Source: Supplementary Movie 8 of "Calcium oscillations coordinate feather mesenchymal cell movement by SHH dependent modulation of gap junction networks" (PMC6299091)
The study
The authors use cultured embryonic chicken dorsal skin to study calcium signals, ion channels and gap junctions in growing feather buds, which have an outer epithelium and an inner mesenchyme.

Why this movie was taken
It belongs to a set in which high-potassium solution (100 mM KCl, used to depolarise membranes) is perfused over buds with or without blockers. Here a stage H&H 35 skin explant was pretreated for 30 min with 150 µM carbenoxolone, a gap junction blocker, before KCl. Virus-infected cells express the calcium sensor GCaMP6s (green, brighter when calcium rises) and mCherry (red, reference for expression level); infection is uneven. Confocal imaging, chamber at 38.5 °C. Left panel: green and red overlay. Right panel: the same bud as a pseudocolour GCaMP6s/mCherry ratio; no colour scale is printed in the frames shown. The clock runs from 00:00 to 09:02, probably min:s. The time of KCl arrival is not stated; bath exchange takes up to about 2 min. Scale bar 50 µm.

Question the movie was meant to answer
How does the calcium signal behave, and where in the bud, when KCl is given after carbenoxolone pretreatment?

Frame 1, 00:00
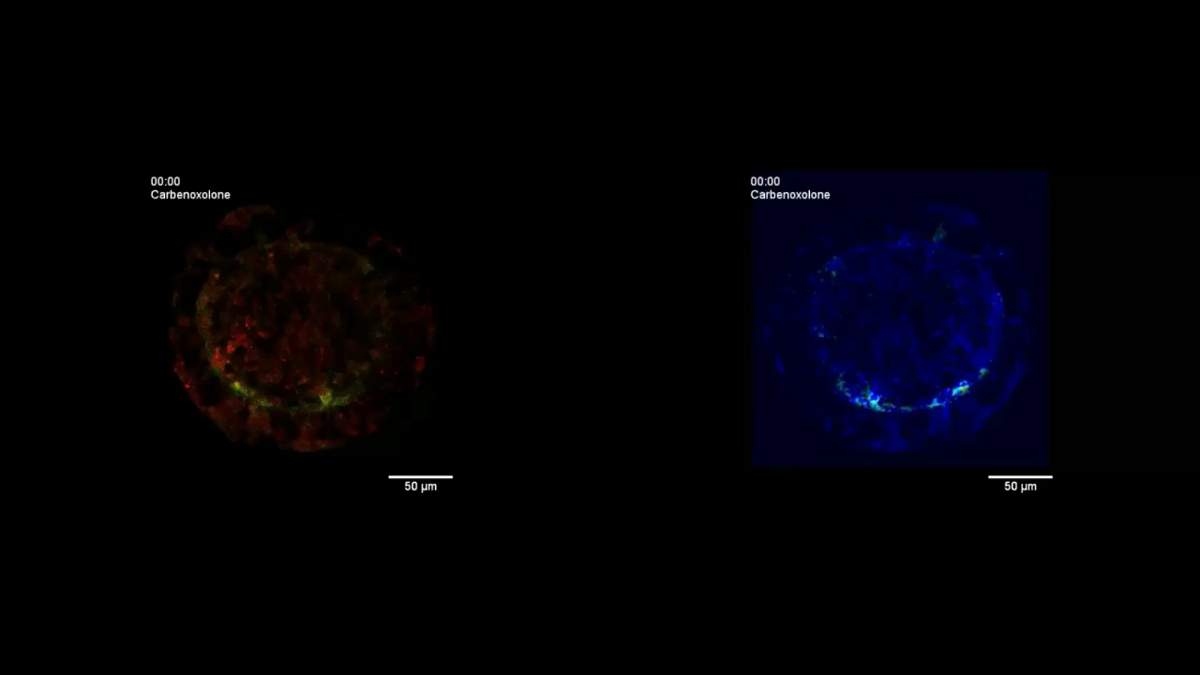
The feather bud is an outgrowth of embryonic skin, seen here in optical section: an outer sleeve of epithelium around a core of mesenchyme, divided by a thin ring that is probably the epithelial-mesenchymal border. Cytosolic calcium normally stays low because pumps export and store it. High KCl collapses the potassium gradient and depolarises cells, so those with voltage-gated calcium channels should admit calcium. Gap junctions, connexin channels between neighbours, can pass current and small messengers; in stage 35 buds injected dye spreads readily through the bud mesenchyme but hardly through its epithelium (PMC11161087). Carbenoxolone should close these channels, so the experiment asks which cells still respond and whether their signals remain coordinated. The drug has other targets: at 100 µM it also blocked voltage-gated calcium currents in retina (reviewed in PMC9328419).

At the start, most of the mesenchymal core is quiet: mCherry shows infected cells there, yet their GCaMP6s/mCherry ratio is low. The outer epithelium also carries mCherry and is mostly low. The ratio is high in a broken arc of cells along one side of the border, where the overlay also shows strong GCaMP6s, with a few isolated spots elsewhere. These cells probably have raised resting calcium, though patchy infection and weak mCherry can inflate the ratio. The on-screen label names carbenoxolone alone, so this is the pretreated baseline, and one frame cannot show whether the arc is steady or flickering.

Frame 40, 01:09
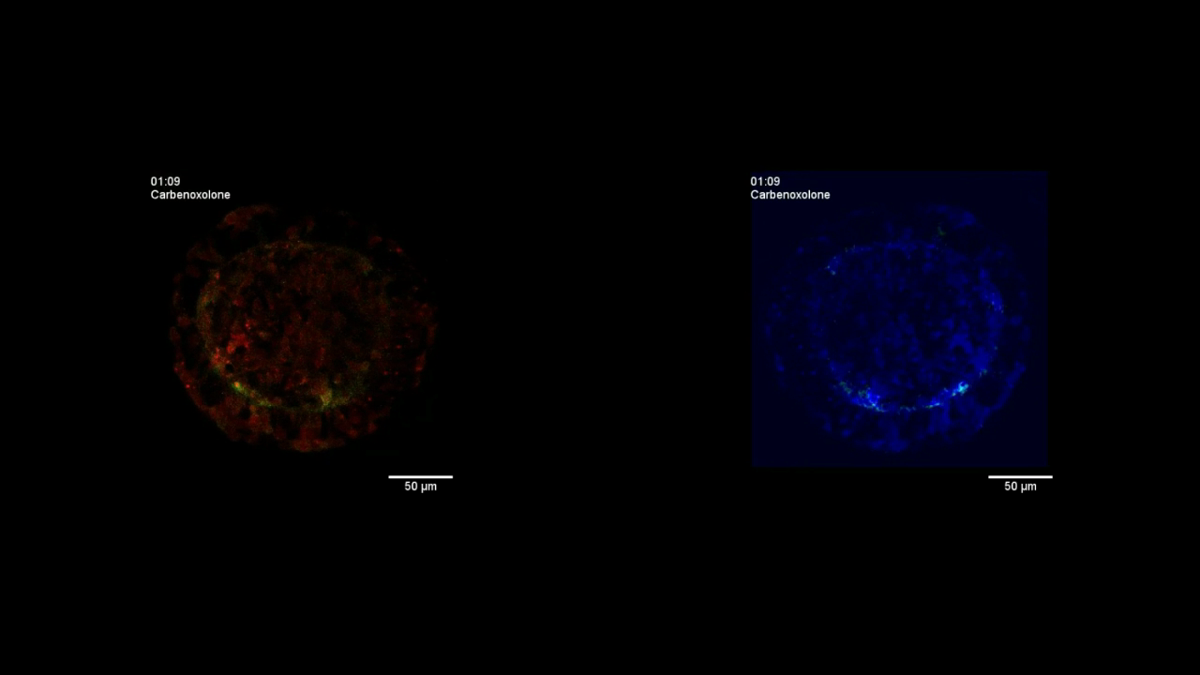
The border cells are already losing calcium signal in this first minute, before any KCl. They remain the same groups along one side of the border, but the area with a clearly high GCaMP6s/mCherry ratio roughly halves, and GCaMP6s along the whole border falls by about a sixth while mCherry there holds steady. The loss is gradual, with flicker on top, so it is a real decline rather than noise.

The mesenchymal core and outer epithelium start no calcium rise; their ratios also slip by about a tenth. A fall shared by every compartment suggests that part of it is bleaching of GCaMP6s, or a slow settling of resting calcium across the bud. The arc loses somewhat more, so its cells may be clearing an initially raised calcium, perhaps left from handling or the start of imaging.

The arc fades where it stands and nothing passes between neighbours. The label still names carbenoxolone alone, so the quiet core is baseline and says nothing yet about a blocked response. The section also wavers slightly between nearby planes, which moves the ratio up and down a little.

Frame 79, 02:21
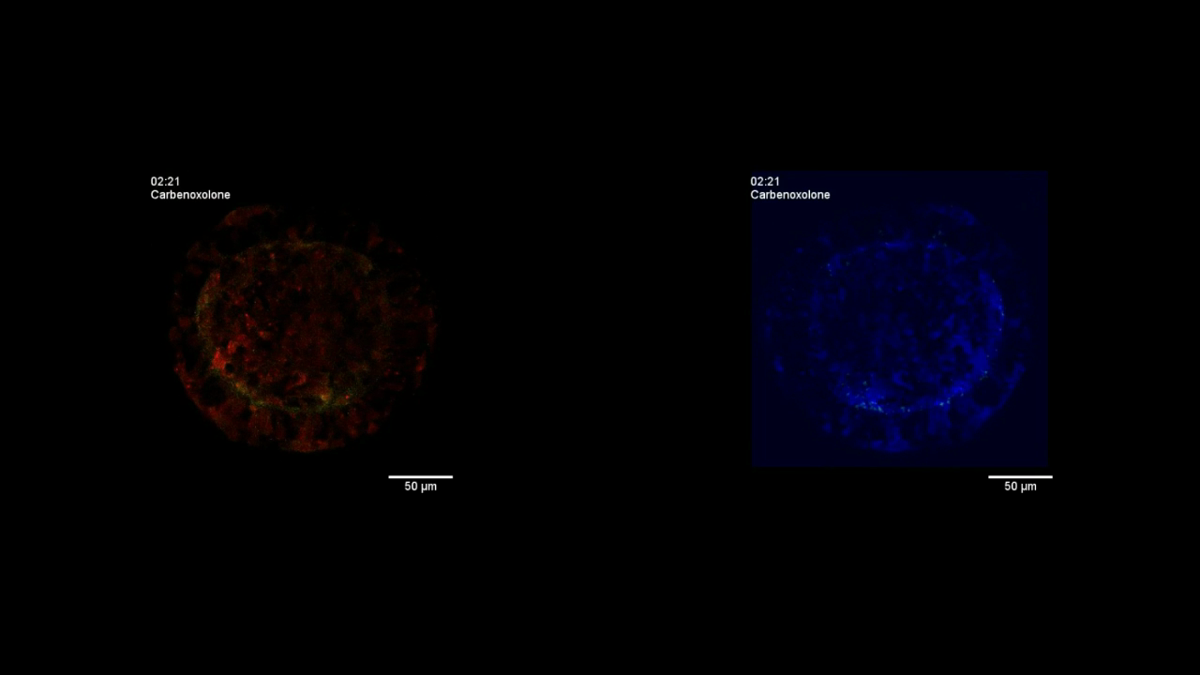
The border cells go on losing calcium signal, while the mesenchymal core and outer epithelium still show no rise. By 02:21 the clearly high-ratio area is about a fifth of what it was at the start, and the two brightest patches have lost about a third of their GCaMP6s/mCherry ratio, leaving scattered weak points. GCaMP6s dims there in the overlay, while mCherry persists.

The core and epithelium drift down too, by about a fifth since the start, so bleaching or a general fall in resting calcium probably accounts for part of the border's loss. The rest belongs to the arc itself: pumps may be clearing calcium as entry or store release slackens, perhaps because carbenoxolone also acts on other channels. The section shifts to a neighbouring plane around 01:23 and then moves back and slightly past where it began, which explains the gaps that sharpen beside the border; it cannot explain a decline that continues through both planes.

Nothing travels from cell to cell. The label still names carbenoxolone alone, so this decline is the pretreated baseline drifting, and later changes have to be judged against a falling level.

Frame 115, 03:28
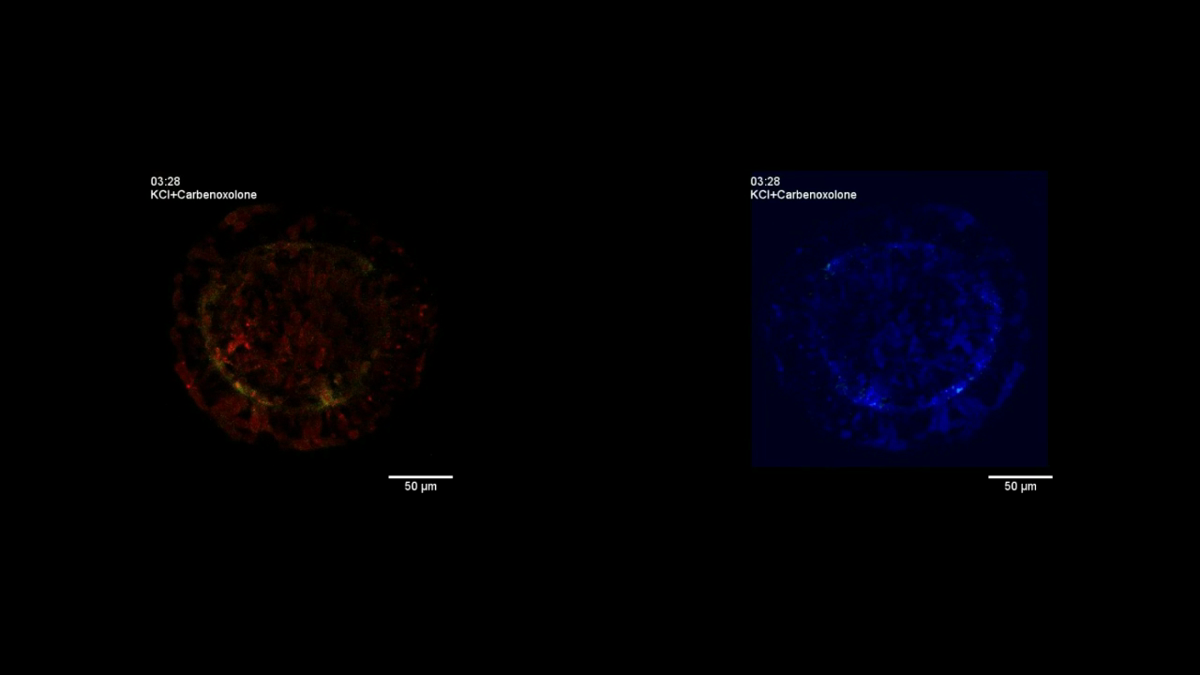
KCl is now being given: the on-screen label changes at 03:00.

Within about half a minute of the switch, the mesenchymal core shows no clear, coordinated calcium rise. Border cells flicker as before until 03:17. By 03:28 a few small groups have a stronger GCaMP6s/mCherry ratio, and GCaMP6s brightens at matching sites in the overlay (the ratio panel is its mirror image). These could be the first cells to depolarise and admit calcium.

Movement explains most of it, however. The section starts to shift at about 03:13 and moves fastest around 03:25 to 03:35, into a plane very like the one it visited near 01:23. Compared with that earlier view of nearly the same cells, the brightened groups on the old arc are dimmer, not brighter, and the core is slightly lower. Only the flank, along the border beyond the old arc, is about a tenth higher, too little to call a response. Because the same shift happened before KCl, the new solution need not have caused it. Bath exchange is also still incomplete, so neither a response nor a block is shown yet.

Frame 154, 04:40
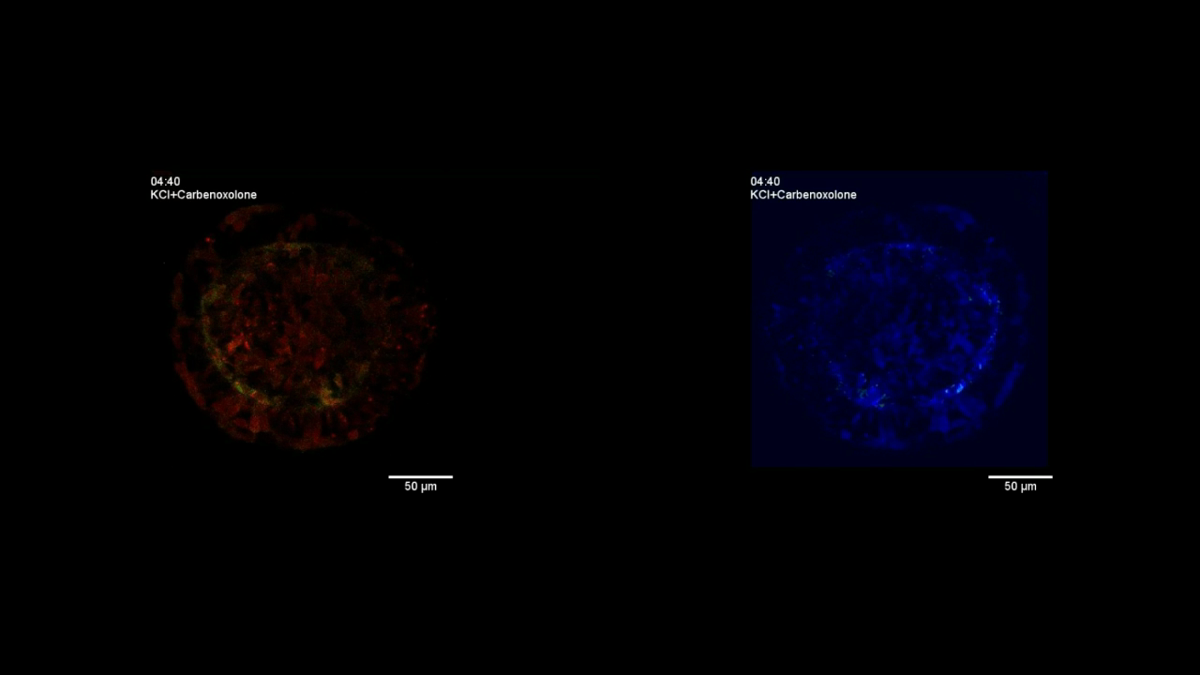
The mesenchymal core stays quiet as KCl builds up: its GCaMP6s/mCherry ratio stays low, and no rise spreads inward from the border. About a hundred seconds after the label switch this silence carries weight. In the companion movie of an undrugged stage 35 bud, core and rim began to rise together about 75 s after the KCl label and were halfway to their peak by about 110 s.

High K+ should depolarise every cell it reaches, without needing gap junctions. Silent core cells may therefore lack enough voltage-gated calcium channels and normally depend on signals from coupled neighbours, or carbenoxolone may be inhibiting calcium entry itself. This movie alone cannot separate these.

The border is not uniform. Against the baseline view of nearly the same plane, the old arc keeps fading, but the flank and the stretch just beyond it are now about 15 to 20% higher, while the core and epithelium are about a tenth lower. This is a small, slow rise that does not synchronise or spread. The section kept shifting until about 03:57 and has held steady since, so the growing difference is probably not movement alone.

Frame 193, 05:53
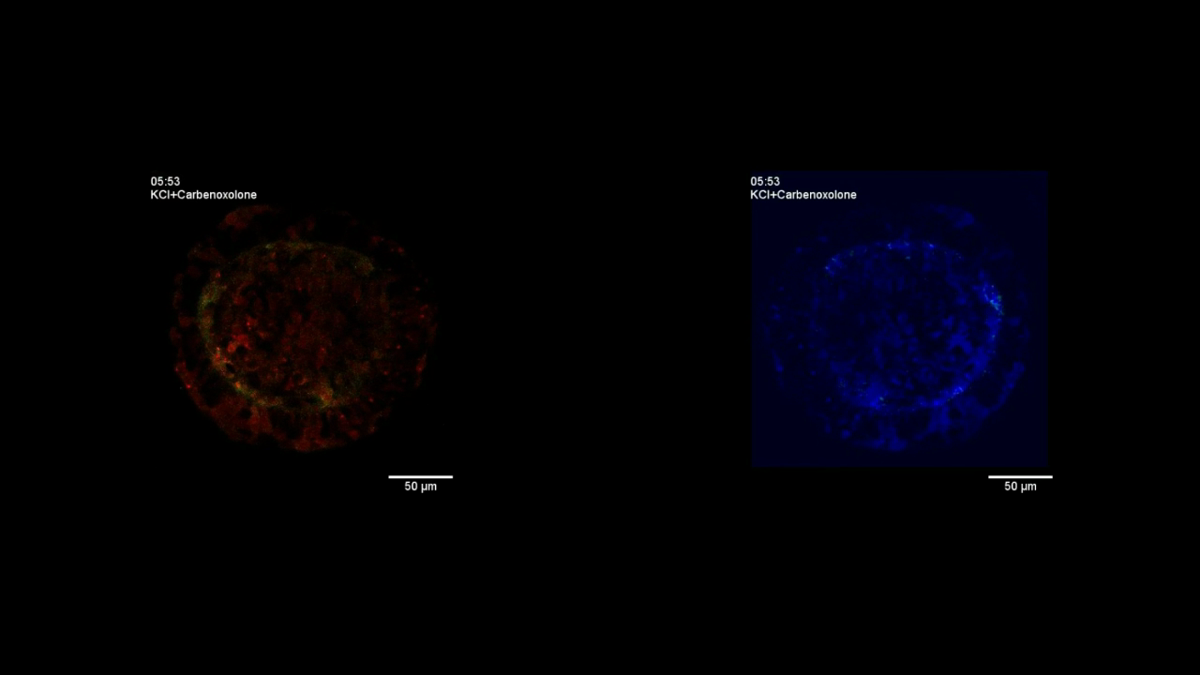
Border cells on the flank now raise their calcium signal under KCl, while the mesenchymal core mounts no response nearly three minutes after the switch. From about 05:24 the flank cluster brightens, with a broader GCaMP6s band at the matching place in the overlay; by 05:29, with the plane barely moved, its GCaMP6s/mCherry ratio is about 40% above the baseline view of the same plane. The stretch just beyond it is about 20 to 30% higher. The old arc and epithelium are lower than at baseline, and the core slightly lower.

The section then moves back toward its pre-KCl plane, mostly between 05:29 and 05:40, and the flank stays high through the move, so changing cells cannot explain the rise. Depolarisation opening calcium channels is the simplest cause, though spontaneous activity remains possible in one bud.

The rise does not recruit the core. In the undrugged companion bud, core cells were near a roughly sevenfold peak at this delay, so slow K+ delivery is an unlikely reason for the silence. That fits a carbenoxolone block, but not whether lost coupling or impaired calcium entry is responsible: carbenoxolone also abolished an L-type-dependent calcium rise in isolated retinal neurons, which have no neighbours to couple to (PMC3146487).

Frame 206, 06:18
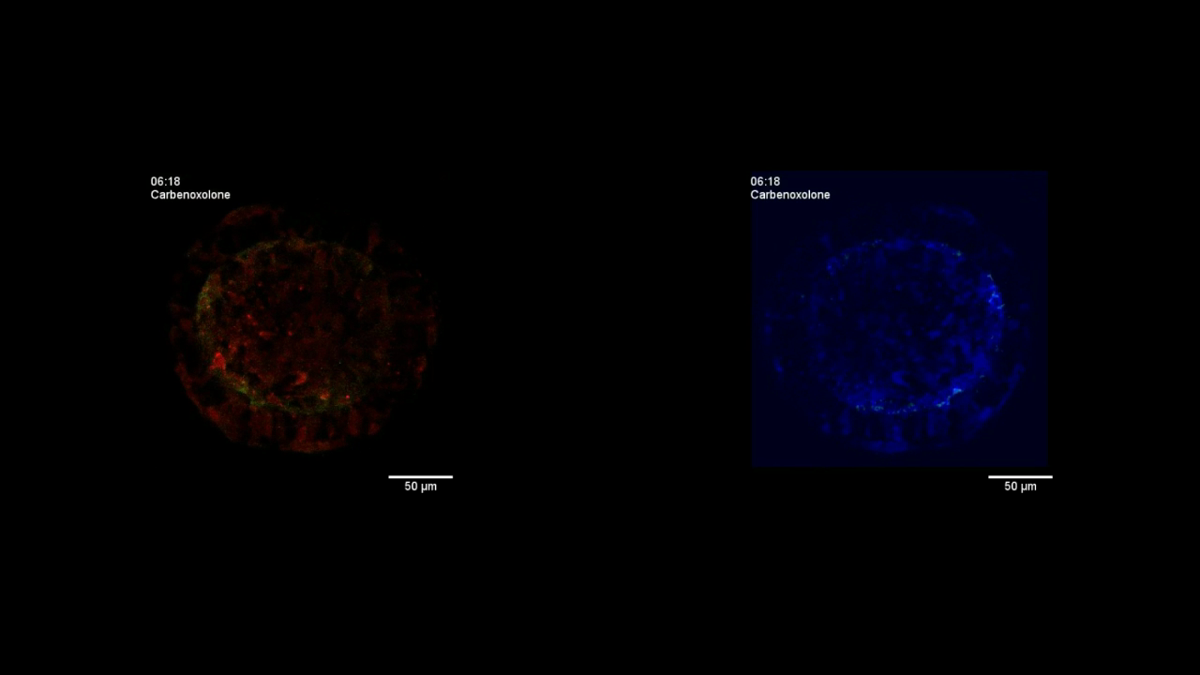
The flank cells reach their strongest calcium signal just as KCl ends, and then begin to lose it. The label drops KCl at 06:04. At 06:02 the section is back almost exactly in its pre-KCl plane, which allows a like-for-like comparison: mCherry on the flank is unchanged, yet GCaMP6s there is about 50% higher than just before KCl. The rise lies in a narrow rim of cells at the border and runs on, more weakly, round the adjoining stretch. The mesenchymal core, compared in the same way, is about a tenth lower and the epithelium lower still. KCl after carbenoxolone was therefore accompanied by a local rim response and none in the core.

By 06:18 the flank's ratio has fallen by about a fifth with mCherry steady, while specks along the old arc become somewhat more frequent, without a front between them. Repolarisation would lower the flank, but within 15 seconds of the label the bath can hardly have exchanged, so a spontaneous decline or a slight change of plane may contribute. The section moves beyond its pre-KCl plane from about 06:13, so from here different cells enter it.

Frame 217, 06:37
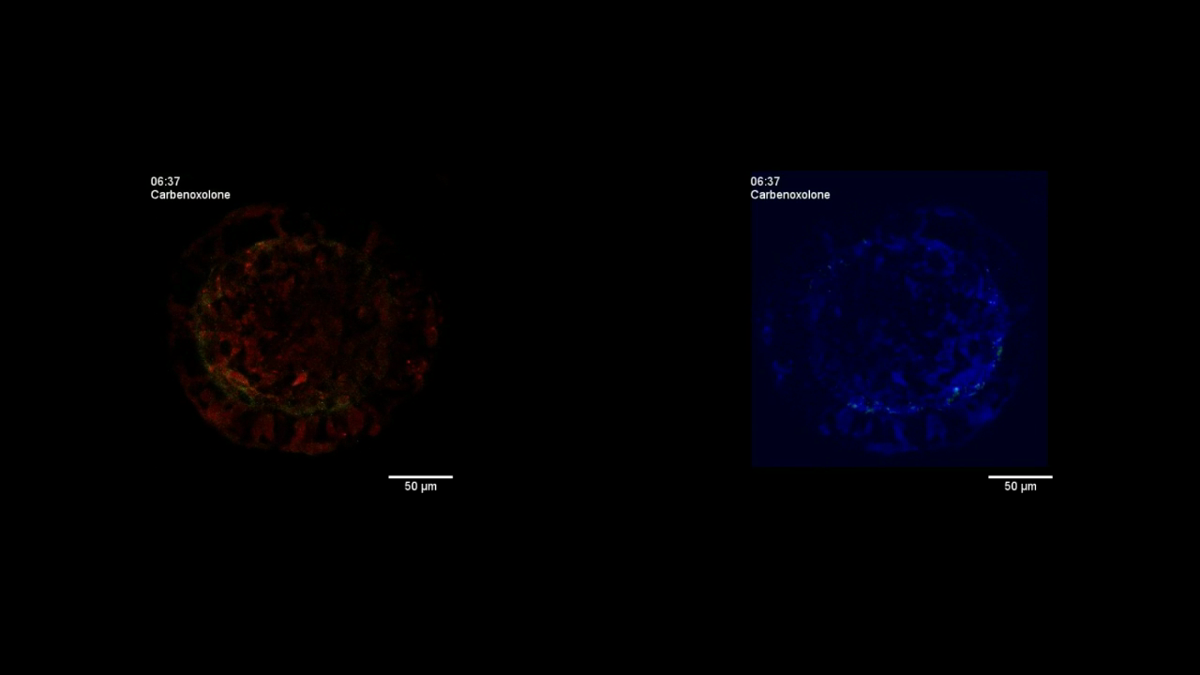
The mesenchymal core remains silent as washout begins, and no delayed calcium rise has appeared in it about half a minute after the label switched. K+ around the cells is probably falling only gradually, so some depolarisation may persist.

Border cells no longer behave alike. The flank cluster that strengthened during KCl continues to weaken, its GCaMP6s/mCherry ratio shrinking to a few faint points by 06:37, back near its pre-KCl level. Patches on the old arc keep flickering, and specks appear along the stretch between the two at 06:37. Repolarisation, closing voltage-gated channels while pumps clear calcium, could explain the flank's decline, but should not brighten its neighbours unless K+ clears unevenly.

Tissue movement is the better explanation for the new specks and part of the fading: the section is moving steadily away from the plane seen during KCl, fastest between 06:29 and 06:37, when new gaps open among core cells, the epithelium looks different and mCherry drops on the flank itself. Core mCherry is also fading, so fewer infected core cells are in view. Without an ordered sequence of neighbours lighting up, the new specks are not evidence of a spreading wave.

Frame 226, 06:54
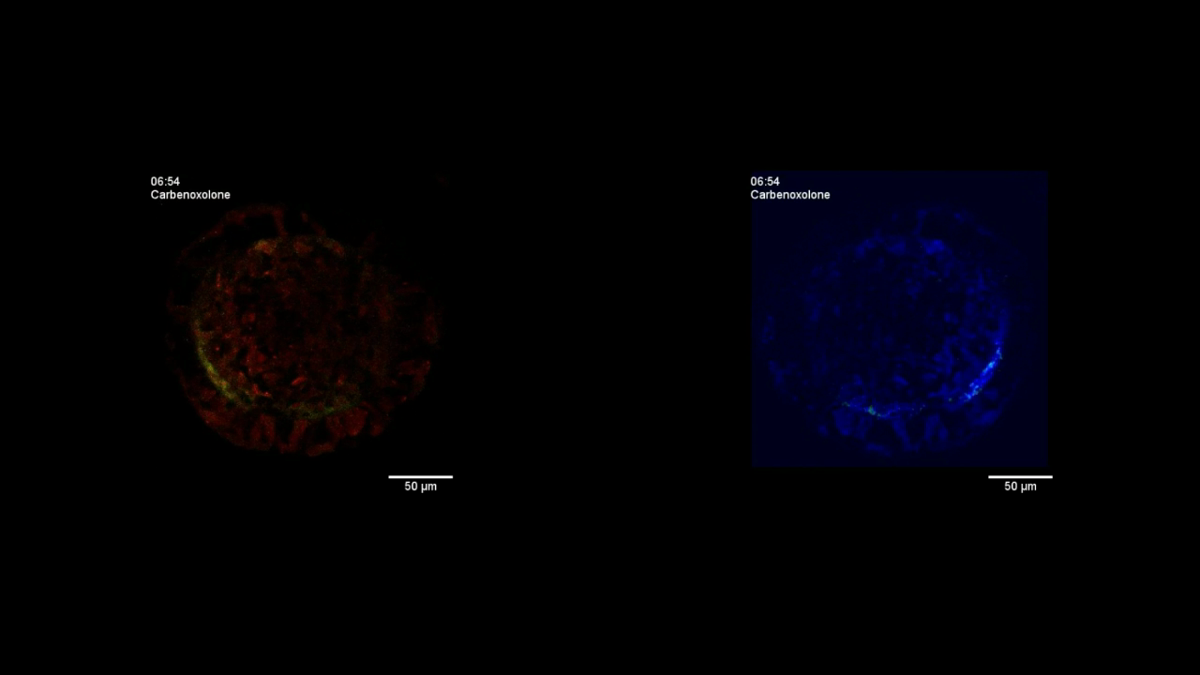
Another group of border cells comes into view with a high calcium signal, while the mesenchymal core stays silent. Between 06:37 and 06:46 the scattered specks on the stretch between the flank cluster and the old arc fill into a nearly continuous band about 50 µm long, still present at 06:54. These are not the flank cells that rose under KCl: that cluster lies farther round and stays dim, so this is not its recovery. The old arc's remaining patch shows no similar rise.

GCaMP6s brightens by about a third along the band from 06:35 to 06:54, but mCherry rises there by about a quarter, so most of the change is more labelled cells entering the section. Over the same seconds core mCherry fades and the overlap with the KCl-period plane keeps falling. The ratio does climb by a fifth at 06:46, and cells sharing a stimulus, such as lingering depolarisation, changing osmolarity or stretch, could do this without gap junctions. Equally, the band may have been bright before it entered the plane, perhaps since KCl.

The stretch brightens more or less as a whole, with no front moving along it or inward.

